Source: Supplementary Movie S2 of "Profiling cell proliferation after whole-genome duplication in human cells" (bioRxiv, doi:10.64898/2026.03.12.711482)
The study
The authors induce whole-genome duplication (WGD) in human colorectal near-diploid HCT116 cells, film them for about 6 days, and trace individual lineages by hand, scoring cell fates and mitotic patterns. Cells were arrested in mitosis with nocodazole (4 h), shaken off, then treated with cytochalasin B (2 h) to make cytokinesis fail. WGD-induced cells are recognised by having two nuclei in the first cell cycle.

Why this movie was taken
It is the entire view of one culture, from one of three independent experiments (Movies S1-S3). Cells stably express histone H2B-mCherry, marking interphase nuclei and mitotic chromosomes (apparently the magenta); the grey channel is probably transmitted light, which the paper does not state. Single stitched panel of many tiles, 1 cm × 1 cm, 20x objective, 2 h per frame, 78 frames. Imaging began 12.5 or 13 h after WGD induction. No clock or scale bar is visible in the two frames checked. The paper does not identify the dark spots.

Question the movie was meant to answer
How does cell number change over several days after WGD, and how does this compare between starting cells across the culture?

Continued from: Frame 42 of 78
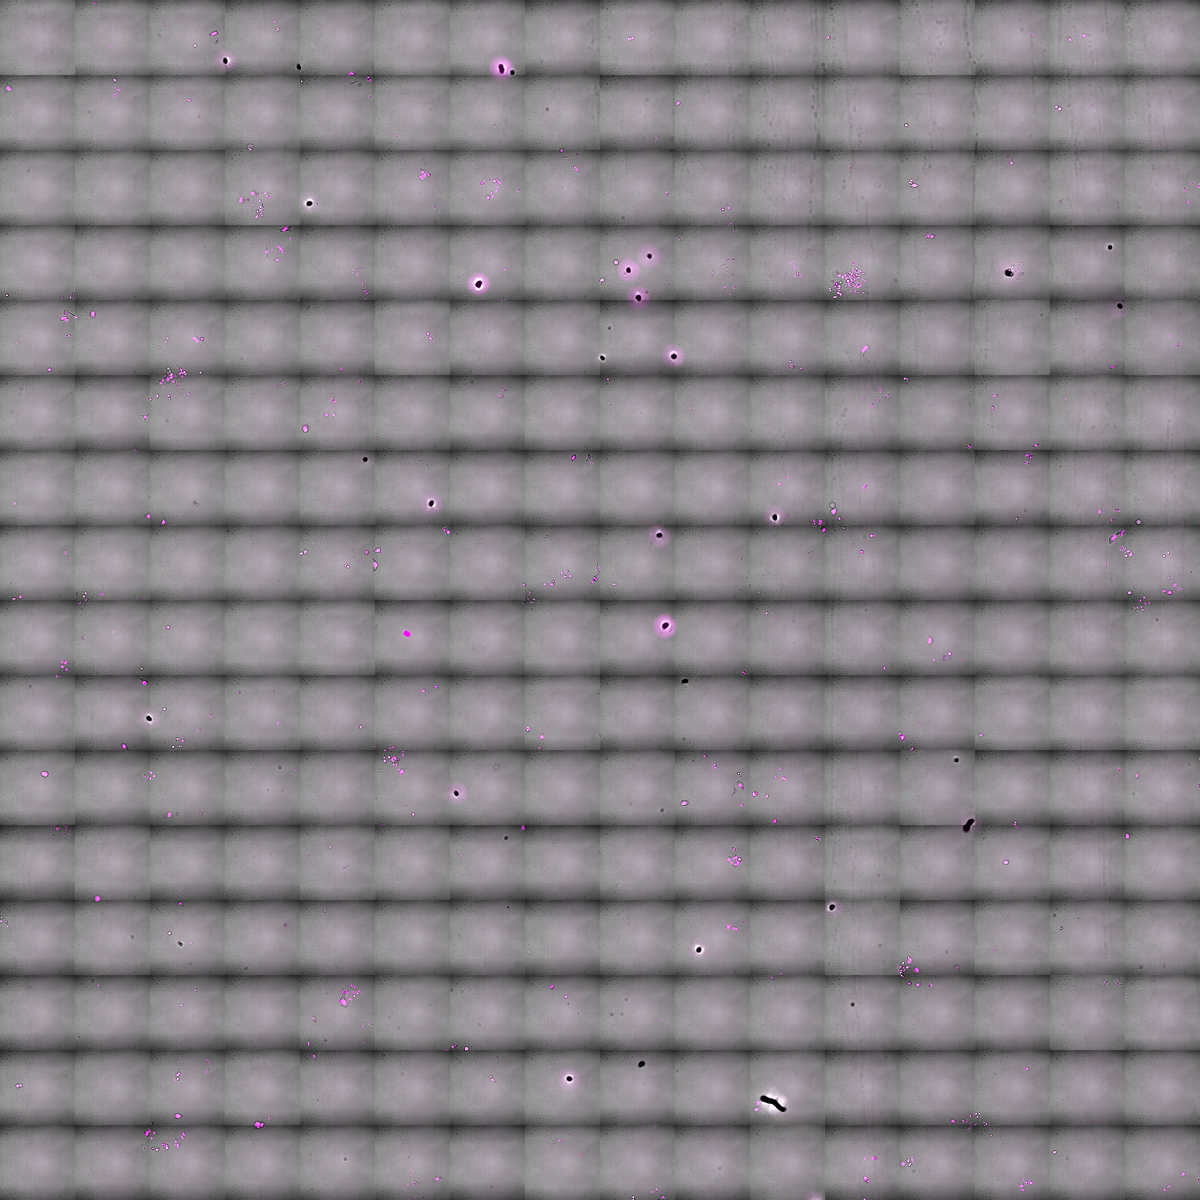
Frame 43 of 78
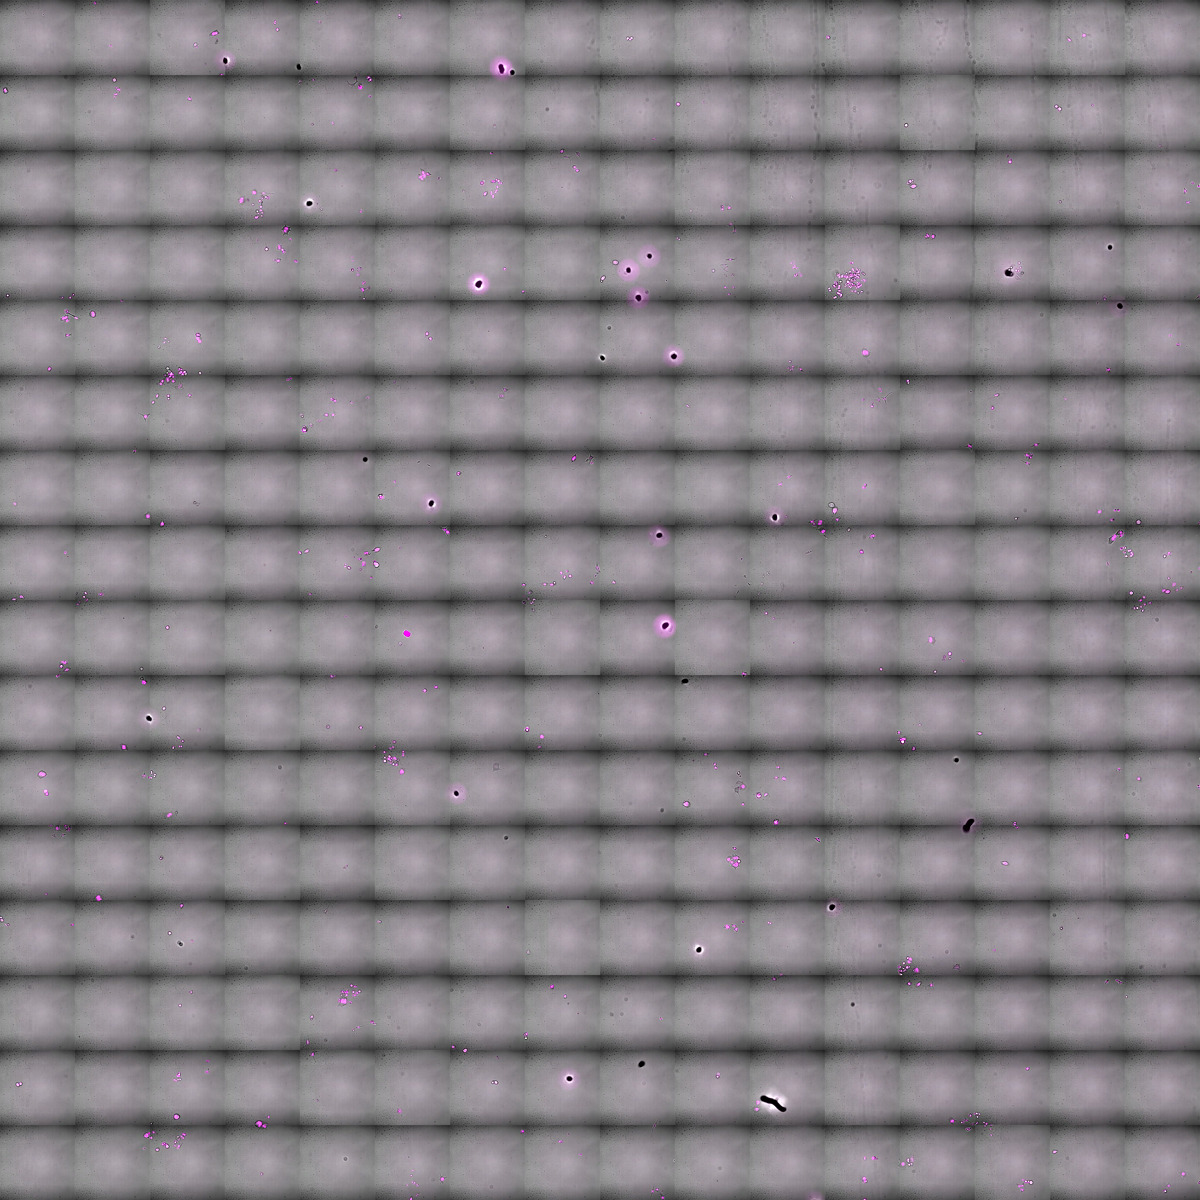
Over these 2 h, to about 97 h after induction, the families barely change, as expected when the interval is only a small part of an HCT116 cycle. The densest colony and the small groups keep about the same H2B-mCherry area in the same places. The island that had opened keeps its nuclei too, so its gain over the previous hours is holding.

Individual cells do change shape. One solitary cell with a greatly enlarged nucleus goes from elongated to compact and round. That fits rounding for mitosis but also partial detachment or early death; later frames showing two daughters, or none, would decide. Another solitary cell, near the edge of the field, shrinks to a small compact nucleus with a dark rim. Chromatin condensing for mitosis could do this, and so could pyknosis at the start of death.

A few bodies appear on empty substrate or near tile seams for this one time point, so I would not score those as births.

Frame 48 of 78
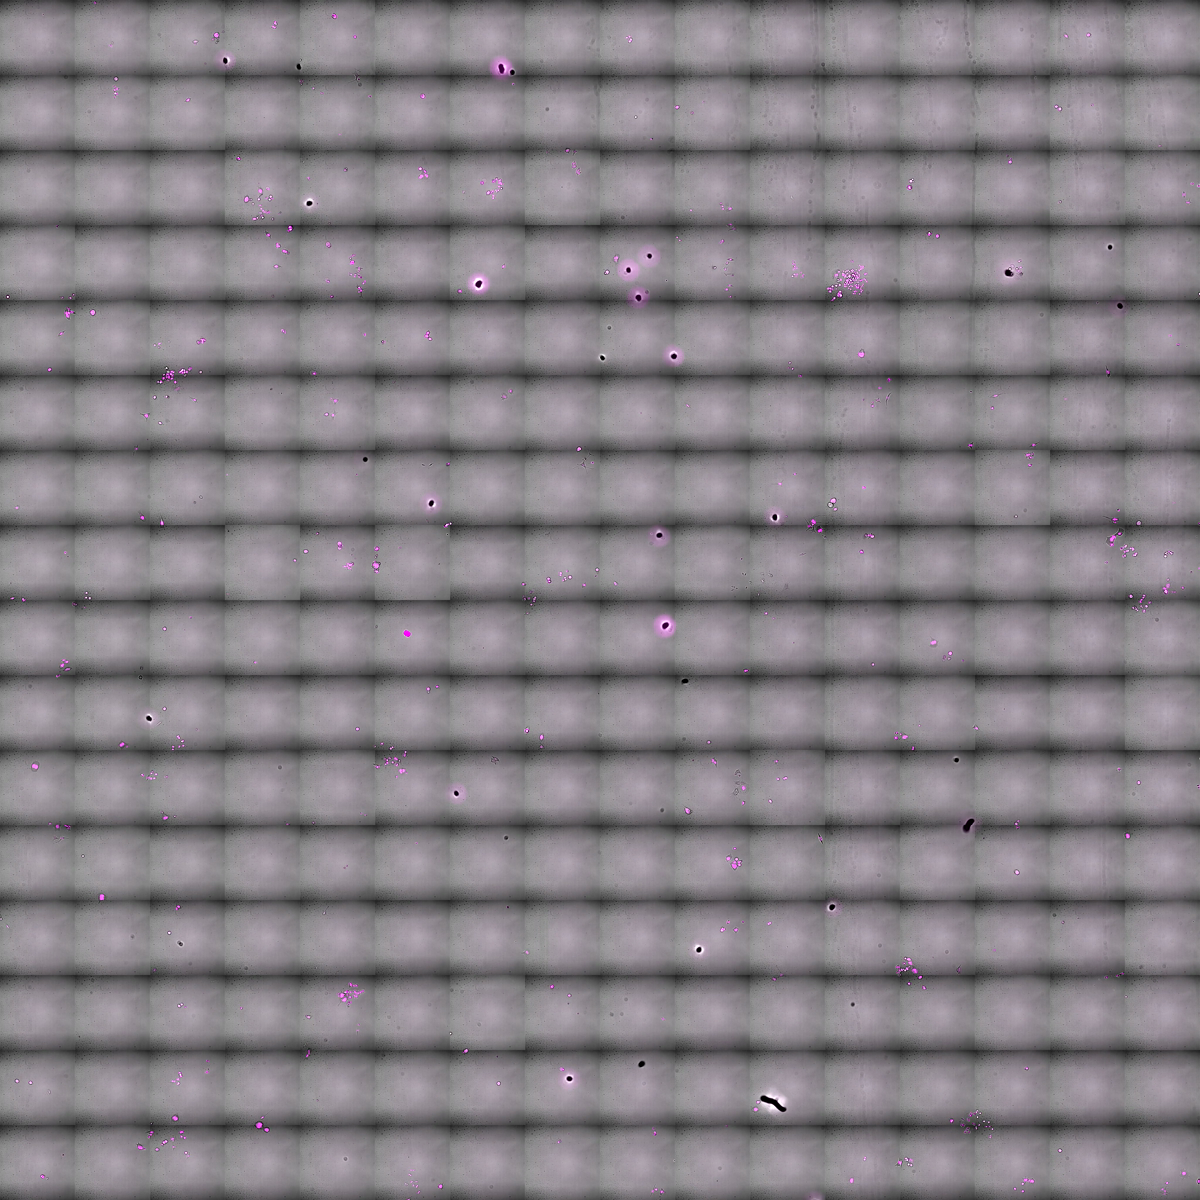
The dividing families grow clearly over these 10 h, to about 107 h after induction. H2B-mCherry in the densest colony covers about a quarter more area. The island that opened earlier goes from about eight nuclei to about a dozen, so division rather than rearrangement explains its expansion. The two late-settled families each reach six or seven small nuclei, keeping to roughly a doubling per day.

The shrunken cell near the edge of the field breaks into a spiky cluster of fragments by about 99 h and is gone 2 h later, with no daughters. Fragmentation then detachment is what apoptosis would look like at this interval, so this is one of the clearer deaths.

Several solitary cells with large nuclei stay single and move only a few nuclear widths while their nuclei keep enlarging. They could be held by p53 or could be re-replicating DNA; at least one nucleus has become two-lobed, as after a failed division or in a binucleate cell. One very large cell beside a small colony draws in and rounds. The very bright body has stayed put.

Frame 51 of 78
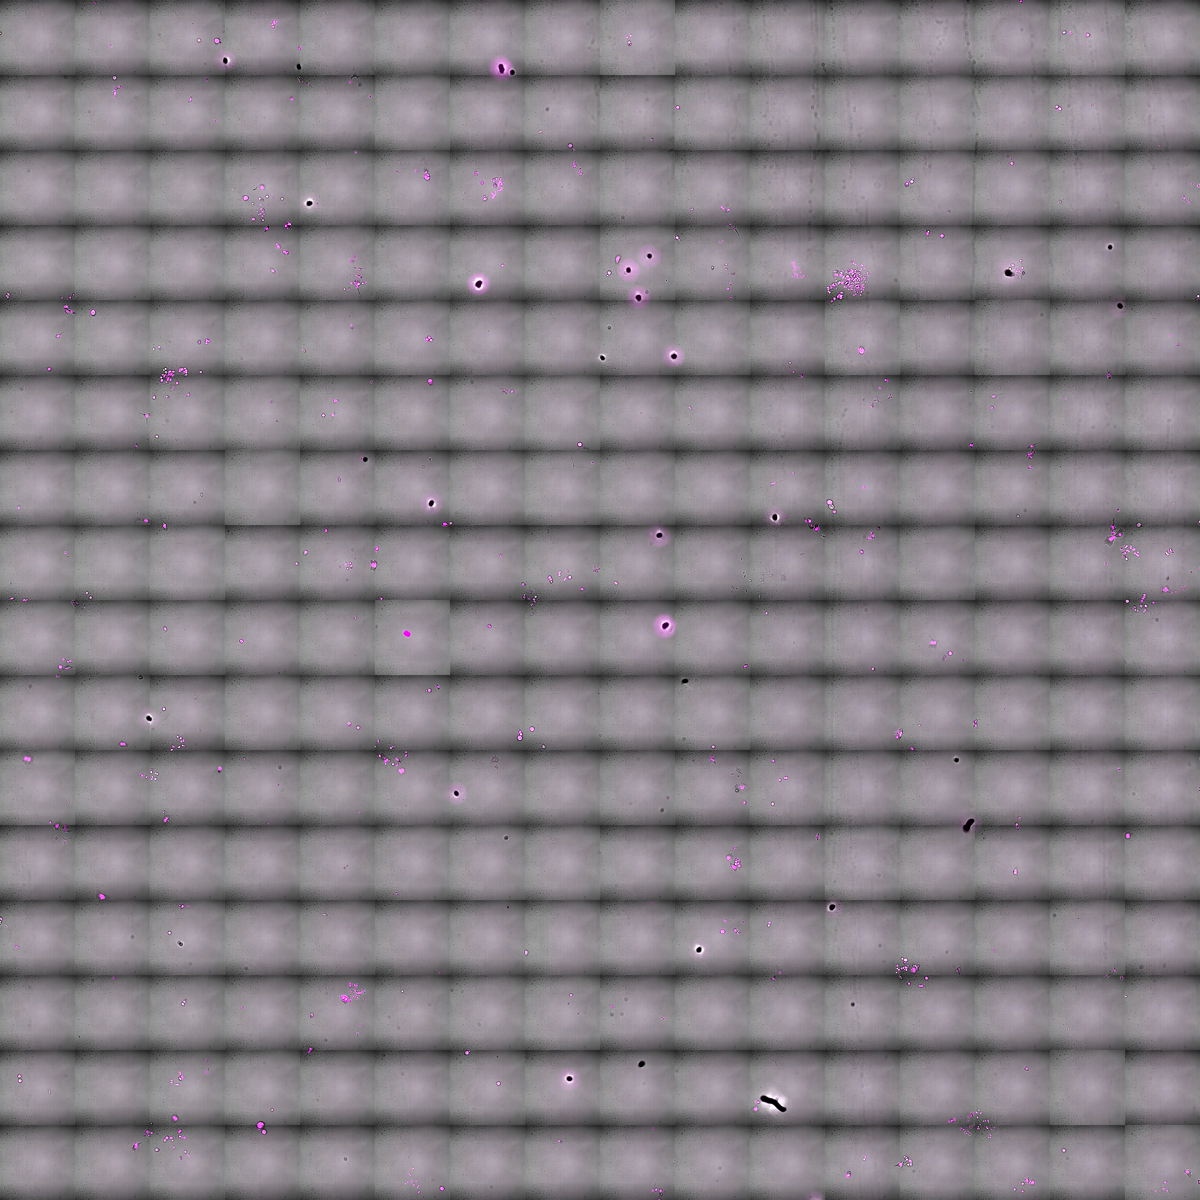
The main families grow measurably even over these 6 h, to about 113 h after induction, only about a third of a typical HCT116 cycle. The densest colony's H2B-mCherry area rises by about 15%, well above its frame-to-frame scatter, and the opened island and the two late-settled families also add nuclei. Divisions must therefore be spread through the interval rather than synchronised.

Several solitary cells with large nuclei remain single while moving a few nuclear widths; their persistence adds to the case for arrest or growth without division, with p53 a likely but unmeasured cause. One very large cell beside a small colony changes state: after drawing in, its chromatin becomes round and mottled. Condensed or fragmenting chromatin would look like this, in a dying cell or one stuck in mitosis.

In one loose group a bright cell disappears within the first 2 h and does not return to its place, so it may have detached. Other bodies appear on empty substrate for a single time point, then vanish. These are probably drifting detached cells or fragments, so sudden appearances alone should not count as proliferation. The very bright body remains settled.

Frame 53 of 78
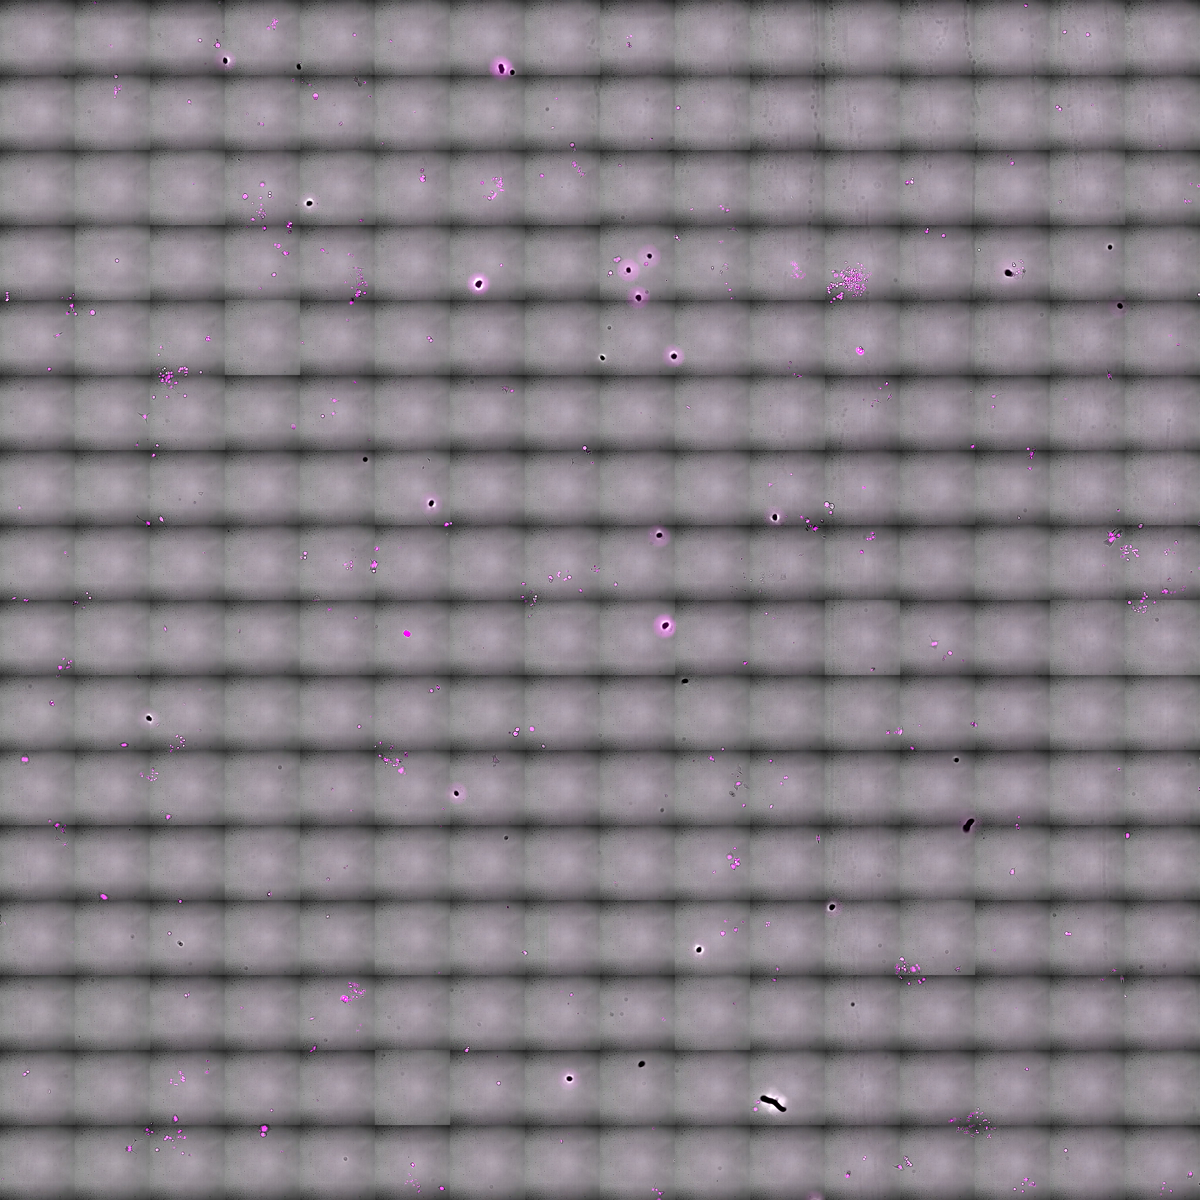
A very large solitary cell changes most over these 4 h, to about 117 h after induction. Its nucleus had enlarged for days without dividing; now it rounds, turns mottled, and its H2B-mCherry signal rises by more than half. Abrupt compaction of a large mass of chromatin fits death or a catastrophic mitosis, and no daughters are visible. The mottled giant beside a small colony keeps the same look, which is long for ordinary mitosis.

The densest colony gains a few percent in area, only just above its scatter, while the late-settled families add a nucleus or two. One loose, elongated group changes more: its points string out, and several bright ones gather at one end. Migration and uneven adhesion could produce this in hours; a few divisions may contribute, but I cannot count a clear gain.

One solitary cell stays single for the first 2 h, then appears as two adjacent points. That fits division, though a fragmented nucleus or drifting neighbour remains possible; persistence and separation would support two daughters. The settled bright body stays put.

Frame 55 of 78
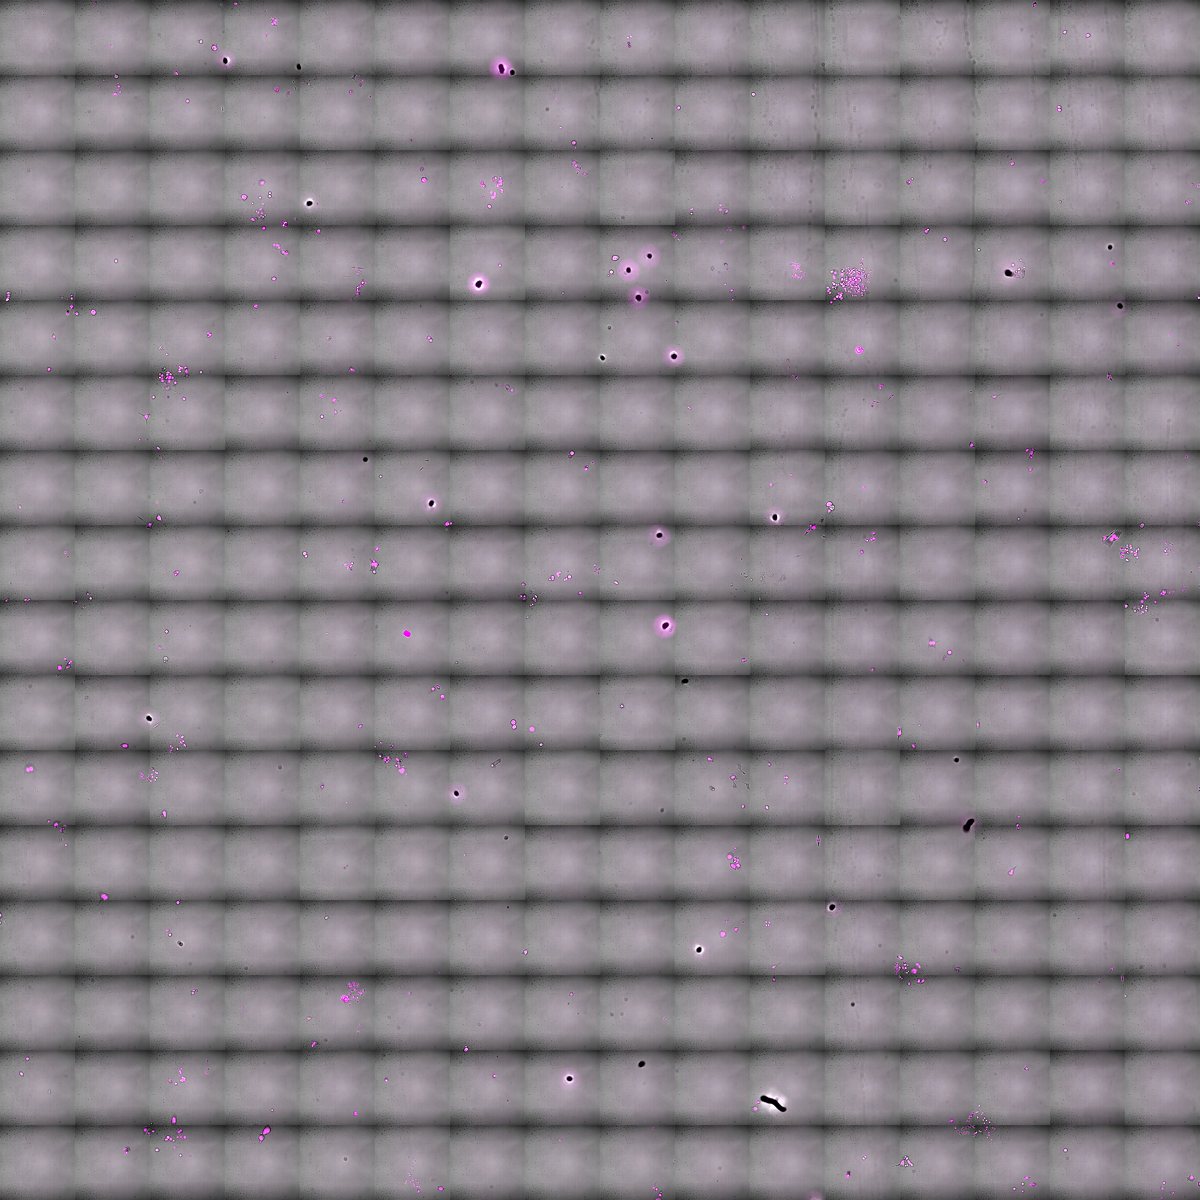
Over these 4 h, to about 121 h after induction, growth is modest and uneven. The two late-settled families add nuclei, by roughly a fifth in H2B-mCherry area, while the densest colony gains only about as much as its scatter and becomes slightly rounder. Crawling and adhesion still reshape several small groups, so outline alone is a poor guide to birth.

Some large solitary cells change shape without an obvious second nucleus. One giant cell, with a smaller partner alongside, goes from round to elongated over both steps, which fits respreading. The two mottled giants remain round and mottled, without daughters, so ordinary mitosis becomes unlikely and a dead or dying state more so.

Survival of other large cells as singles still suits arrest or growth without division. Two loose groups show fewer or fainter nuclei by the end. Death or detachment of unstable daughters is plausible, but one group lies by a tile seam, where points flicker, so I would not score deaths there.

